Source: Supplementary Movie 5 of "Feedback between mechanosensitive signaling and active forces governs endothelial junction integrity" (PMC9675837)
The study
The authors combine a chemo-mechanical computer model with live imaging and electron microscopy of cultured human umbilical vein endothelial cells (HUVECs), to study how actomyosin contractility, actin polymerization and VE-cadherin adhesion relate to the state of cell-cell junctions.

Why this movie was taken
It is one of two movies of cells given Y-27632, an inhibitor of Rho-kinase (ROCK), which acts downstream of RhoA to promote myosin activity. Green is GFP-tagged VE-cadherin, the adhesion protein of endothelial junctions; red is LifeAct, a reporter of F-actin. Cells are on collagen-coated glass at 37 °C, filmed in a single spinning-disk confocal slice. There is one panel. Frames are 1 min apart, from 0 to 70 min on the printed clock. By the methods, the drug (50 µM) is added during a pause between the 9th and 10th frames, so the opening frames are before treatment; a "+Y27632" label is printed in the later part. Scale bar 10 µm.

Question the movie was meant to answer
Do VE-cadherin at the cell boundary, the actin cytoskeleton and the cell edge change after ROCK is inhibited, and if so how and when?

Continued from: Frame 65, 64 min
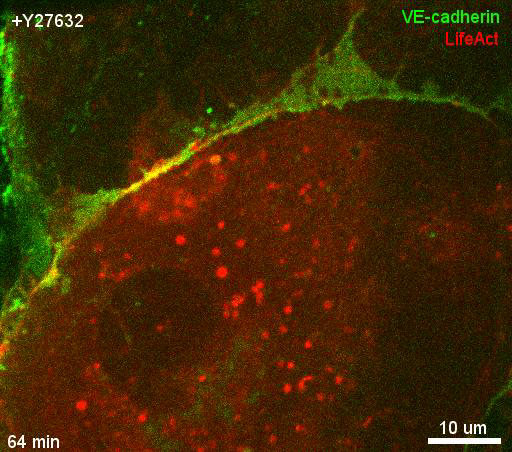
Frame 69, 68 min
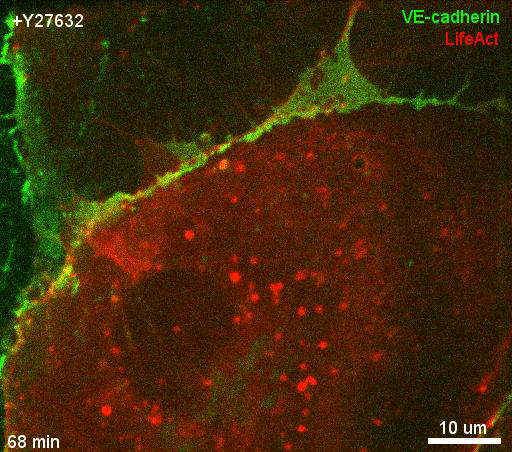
The central cell again seems to gain adhesion as protrusive F-actin withdraws. The LifeAct sheet over the neighbour does not grow beyond about 7 µm. By 66 min its edge turns concave and trails a thin process, like a retraction fibre. VE-cadherin puncta at its base fill into a faint patch about 5 µm across by 68 min, while LifeAct on the adjoining junctional line dims, suggesting that retained overlap is binding.

Inside the cell, the flare beneath this line condenses at 65 min and moves about 10 µm along the border by 68 min, roughly 2.4 µm/min against the field's drift, widening between junction and nucleus. Its steady passage supports a travelling actin wave better than separate bursts, although new assembly ahead of old disassembly would be the mechanism, which LifeAct cannot prove.

The triangular VE-cadherin sheet between the two neighbours becomes smoother and denser. F-actin flares along the lower flank, which moves with the interior. Thick stress fibres stay absent, but a faint, thin actin arc now curves inside the cell parallel to the upper edge, so bundling is not wholly lost. A LifeAct rim also forms around the dark vacuole by 68 min.

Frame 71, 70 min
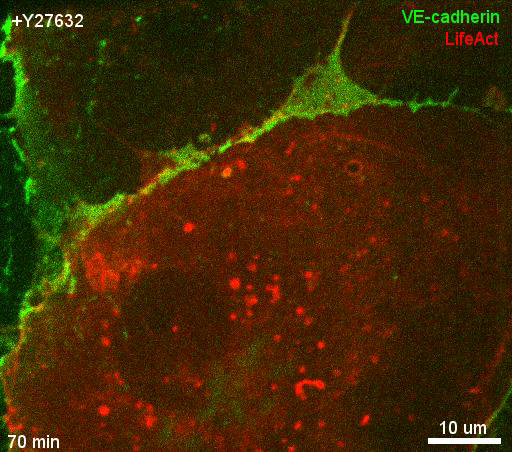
The central cell turns the LifeAct-rich overlap over its neighbour into denser adhesion. The faint VE-cadherin patch becomes a brighter mesh by 69 min and a compact cluster joined to the junction by 70 min, while the LifeAct sheet beside it shrinks. This again fits protrusion first and VE-cadherin binding second. The VE-cadherin sheet at the three-cell corner persists.

The presumed actin wave moves another 4 µm or so along the border, through the narrow cytoplasm between junction and nucleus, and splits into streaked clumps without a new sheet beside it, so it need not end in a protrusion. Two puncta are replaced by a hooked F-actin rod about 4 µm long, and the LifeAct rim around the persistent vacuole is clear at 70 min, perhaps actin assembling on a macropinosome. The thin actin arc under the upper edge sharpens to 20 µm or more at 69 min, hinting that some edge-parallel bundling can form without thick stress fibres.

Across the movie, thick stress fibres are lost while the upper junction, broken before the drug, becomes sealed and partly broad, with overlaps that still come and go. That supports protrusion-driven adhesion under weakened myosin pull, although lobes formed before treatment and the flank was never securely bridged.

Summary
Endothelial junctions balance two actin systems. ROCK-driven myosin pulls through bundles linked to VE-cadherin, while branched polymerization, probably Arp2/3-based, pushes membrane over neighbours so that VE-cadherin can bind across a new overlap. Before the drug (0-9 min), the central cell had thick stress fibres, a spiked, fragmenting VE-cadherin plaque, a broken junction with a small intercellular hole beside the plaque, and a concave, tethered flank. Small protrusions formed but did not repair the break.

From 10 min, with ROCK inhibited, bundles near the junction thinned and a sheet spread over the neighbour by 11-12 min, while most deeper fibres still stood. Those fibres fell fastest at 14-18 min. VE-cadherin clusters merged by 15 min, membrane covered the hole by about 17 min, VE-cadherin bridged it at 20-21 min, and the upper junction was continuous by 22 min. The flank straightened and moved away from the nucleus. The last nuclear-side bundle broke up by 48 min. F-actin then flared in short-lived ruffles and lobes. Some lobes were followed by VE-cadherin (53-55, 58-64 and 66-70 min), while others failed. Overlap kept turning over, but a dense corner sheet remained at 70 min, and a thin edge-parallel actin arc appeared from about 66 min.

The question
All three changed. Partial loss of junctional bundles and wider protrusion are both present by 10-12 min, so the movie cannot say which came first; most stress-fibre loss came later, at 14-18 min. The edge then advanced beyond field drift at 22-35 min. VE-cadherin shifted from broken and spiked (0-14 min) to continuous (22-32 min), then to broad, dynamic overlaps (44-70 min). In other HUVECs, given TNF-α, Y-27632 also replaced discontinuous junctions with linear ones (PMC2845098).

The movie answers clearly that they changed and roughly when, but only partly why. Protrusion and remodelling preceded the drug, the pause length is unknown, and this is one cell without a vehicle or washout control. The study's other Y-27632 movie shows the same loss of stress fibres, mostly within 15 min of the drug label, whereas an untreated F-tractin movie keeps its fibres for 60 min. Sealing is less general: in that other Y-27632 movie, gaps widen beside one border at about 41-70 min while another border keeps a dense VE-cadherin band. Tension was not measured, focus shifts affect intensity, and 50 µM Y-27632 can inhibit other kinases.

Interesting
The hole beside the plaque lay where VE-cadherin later ran between the two upper neighbours, so it was probably a three-cell corner gap. LifeAct-rich membrane covered it 3-4 min before VE-cadherin bridged it, and a VE-cadherin sheet then persisted there, mesh-like at 38-48 min and dense at 70 min. Corners may stabilize overlap when tension is low. The order is clear, its cause uncertain. Photobleaching recovery at corners versus two-cell borders, mosaic labelling and electron microscopy would test this.

A LifeAct-rich patch moves about 10 µm along the border at 64-68 min, then another 4 µm between junction and nucleus by 70 min. It could be an excitable actin wave that sometimes feeds protrusion. I am moderately confident of a wave, less so of its function. Faster imaging with Arp2/3 and Rac reporters, plus Arp2/3 inhibition, would test it.

A LifeAct ring near the lower flank stays open from 42 to 54 min, narrowing to about 3 µm and widening again to 5 µm. A dark vacuole about 1.5 µm across persists from about 53 min and has an actin rim by 68 min, and a body positive for both markers leaves the junction by 58 min. Circular dorsal ruffles are propagating actin fronts that can precede macropinocytosis (PMC5481797), so low ROCK activity may favour macropinocytosis and perhaps VE-cadherin uptake, but the ring was not seen to close. Confidence is low; fluorescent dextran, surface-labelled VE-cadherin and z-stacks would test it.

